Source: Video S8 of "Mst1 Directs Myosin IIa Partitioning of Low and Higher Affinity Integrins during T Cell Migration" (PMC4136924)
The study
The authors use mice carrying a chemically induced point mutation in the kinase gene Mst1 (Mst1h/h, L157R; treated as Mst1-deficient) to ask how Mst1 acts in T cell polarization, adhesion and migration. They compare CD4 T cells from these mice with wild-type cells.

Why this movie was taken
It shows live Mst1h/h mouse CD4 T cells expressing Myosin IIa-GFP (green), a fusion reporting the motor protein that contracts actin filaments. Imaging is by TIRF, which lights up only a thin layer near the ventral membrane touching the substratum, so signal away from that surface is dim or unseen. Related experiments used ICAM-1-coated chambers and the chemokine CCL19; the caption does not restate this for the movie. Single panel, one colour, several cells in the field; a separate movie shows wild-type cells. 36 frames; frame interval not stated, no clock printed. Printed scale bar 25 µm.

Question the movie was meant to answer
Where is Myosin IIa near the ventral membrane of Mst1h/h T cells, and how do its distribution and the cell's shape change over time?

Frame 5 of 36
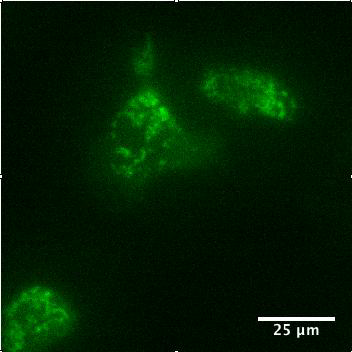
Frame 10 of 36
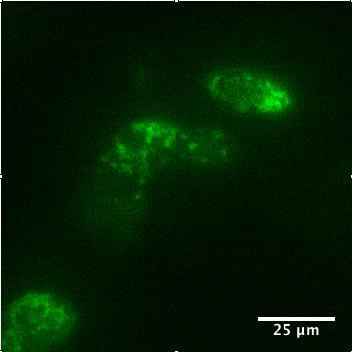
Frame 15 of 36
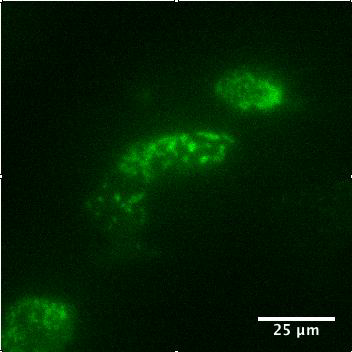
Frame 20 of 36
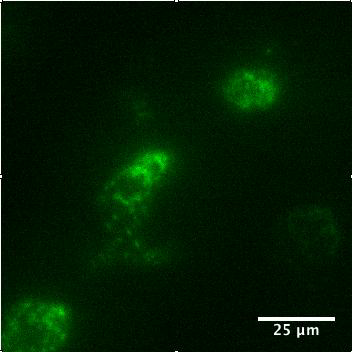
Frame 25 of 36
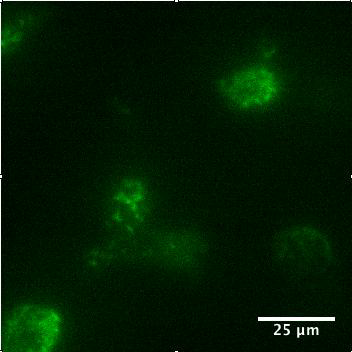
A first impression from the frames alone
Protrusions seem to age from smooth to punctate, and a new smooth front takes over from each punctate one. Seen: the side lobe is smooth in frames 3-8, gains Myosin IIa puncta from about frame 9, stalls, and is absorbed by frame 20. The forward sheet is nearly puncta-free until about frame 11, fills with puncta by frames 15-20, and stops advancing. A new smooth lobe then grows from its flank at frames 21-24, while the remaining punctate lobe stalls and merges into the rear by frame 35. In both contests the smoother protrusion survives. Inference: Myosin IIa assembly may act as a clock that limits the life of each front, and steering may come from a younger front replacing an older one. Puncta could equally be a result of stalling, or of the lobe settling into TIRF range. The last lobe gains puncta from frame 26 but still advances, so puncta well behind the edge do not stop it. Puncta reaching the edge may be what matters.

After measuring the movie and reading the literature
Myosin spots appear after a T cell protrusion slows
In one crawling mutant T cell, three of three protrusions began with smooth myosin and later gained nearly stationary myosin spots; one of the two that stalled clearly slowed before its spots formed, the order in the other could not be settled, and a third kept advancing with spots close to its edge.

A crawling T cell extends a thin front and later contracts the material behind it with myosin. The first reader saw three fronts of one Mst1-deficient cell turn from smooth to spotted, and proposed that the spots time each front's death.

First, what went against my own reading. I expected slowing to precede puncta in both stalls. It does in one of two. In the forward sheet the slowing falls at frame 12 or 15-16, depending on edge threshold, and persistent spots near the edge emerge at frames 11-14, so the order is open. At puncta thresholds close to noise the ordering also vanishes in the side lobe, and spots of low amplitude are often missed. A fixed delay beats a fixed gap in only one of four fronts.

What is seen: all three lobes begin with diffuse myosin and later gain puncta, which hardly move relative to the glass. The side lobe slows at frames 4-6. Its near-edge texture does not persist from frame to frame above chance until frames 8-9, then persists strongly, so the early faint signal behaves like noise. The last lobe keeps advancing although persistent puncta lie 4-24 px behind its edge at frames 24-27. Thus puncta at the edge did not start the one stall whose order is clear, and did not stop the one lobe that kept going. In the second and third lobes contrast rises over flat or falling diffuse signal, so settling into the TIRF layer is not sufficient; it may contribute in the first.

What is untested: why any lobe stopped, whether clusters at a distance brake the edge, and whether they drive the later retraction. Contact with the neighbour could explain the side lobe, but the pixels do not settle it. The idea that the younger front wins rests on two linked contests in one cell, and in the first the winner was itself spotted by frame 18.

The sequence is not particular to the mutant: one wild-type cell in Video S7 has a smooth front with trailing puncta, and Fig. 4B shows its sheet filling before a new front grows. The paper reports clusters in multipolar protrusions and prints this cell, without the order of events. The nearest work I opened shows edge myosin rising after retraction onset in endothelial cells. What remains new is one T cell example. I score it as a new case of a known kind, with low interest.

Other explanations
1. Puncta reaching the edge stop the front (the reader). Against: L1 slows 2-5 frames before persistent puncta; L3 keeps advancing with puncta 9-24 px behind its edge. For: L2 puncta become persistent at frames 11-14, around its slowing, so it could fit L2; and dim clusters could be missed in L1. About 12%. Braking at a distance by puncta further back, or by unclustered myosin, is not excluded.

2. Settling into the TIRF field makes the puncta. For: in L1 diffuse signal and contrast rise together (54 to 83, 3.6 to 16.3, frames 9-15). Against: in L2 (frames 12-16) and L3 (frames 30-34) contrast rises over flat or falling diffuse signal. About 15% as main cause; a likely contributor in L1.

3. Contact with the neighbour stopped L1. The masks merge or lie about 3 px apart at one threshold. Profiles show a valley of 28-39 over background 15-16, so neither contact nor a clear gap is shown. About 35% for L1; cannot explain L2.

4. Smoother front always wins. Two contests in one cell, not independent; L2 was punctate by frame 18 while L1 collapsed. One wild-type puncta-poor lobe seems to lose, ownership uncertain. Not testable.

5. Specific to Mst1 loss. Against: one wild-type cell in S7 and Fig. 4B shows the same sequence. About 5%.

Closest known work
Nearest: PMC11378911 (opened, passages). Endothelial cells: edge-proximal myosin light chain is low in protrusion and early retraction, rises from retraction onset and peaks minutes after Rho. Same: myosin near the edge follows the change in motion. Differs: cell type, Rho sensor, no competing lobes. Left as new: one example in a T cell of slowing before puncta form, and of near-stationary puncta following the front.
PMC7265309 (opened, passages): dendritic cells resolve competing protrusions by local actomyosin retraction through Lfc/RhoA. Differs: microtubule trigger, no puncta timing.
PMC13015316 (opened, passages; 2026 preprint): neutrophils; front myosin level has little association with protrusion lifetime, cumulative engagement goes with longer life. Differs: 3D; runs against a simple stop-clock.
PMC3396643 (opened, passages): fibroblasts after blebbistatin washout; lamellipodia recover before myosin filaments reappear. Differs: drug recovery.
PMC4491822 (abstract only): transient front myosin IIA slows dendritic cells, which favours the reader's idea.

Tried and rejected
Global edge segmentation merged the cell with its neighbour and was replaced by kymographs. My first conclusion, that both stalls preceded puncta, was withdrawn: lower puncta thresholds and the persistence test leave L2 unresolved. A precise fixed delay was not established. The neighbour's bright late process could be a protrusion or a tail. Contact of L1 with the neighbour is inconclusive. Absolute speeds are not claimed: the scale bars disagree and there is no clock. The last literature search was refused because the limit was reached.

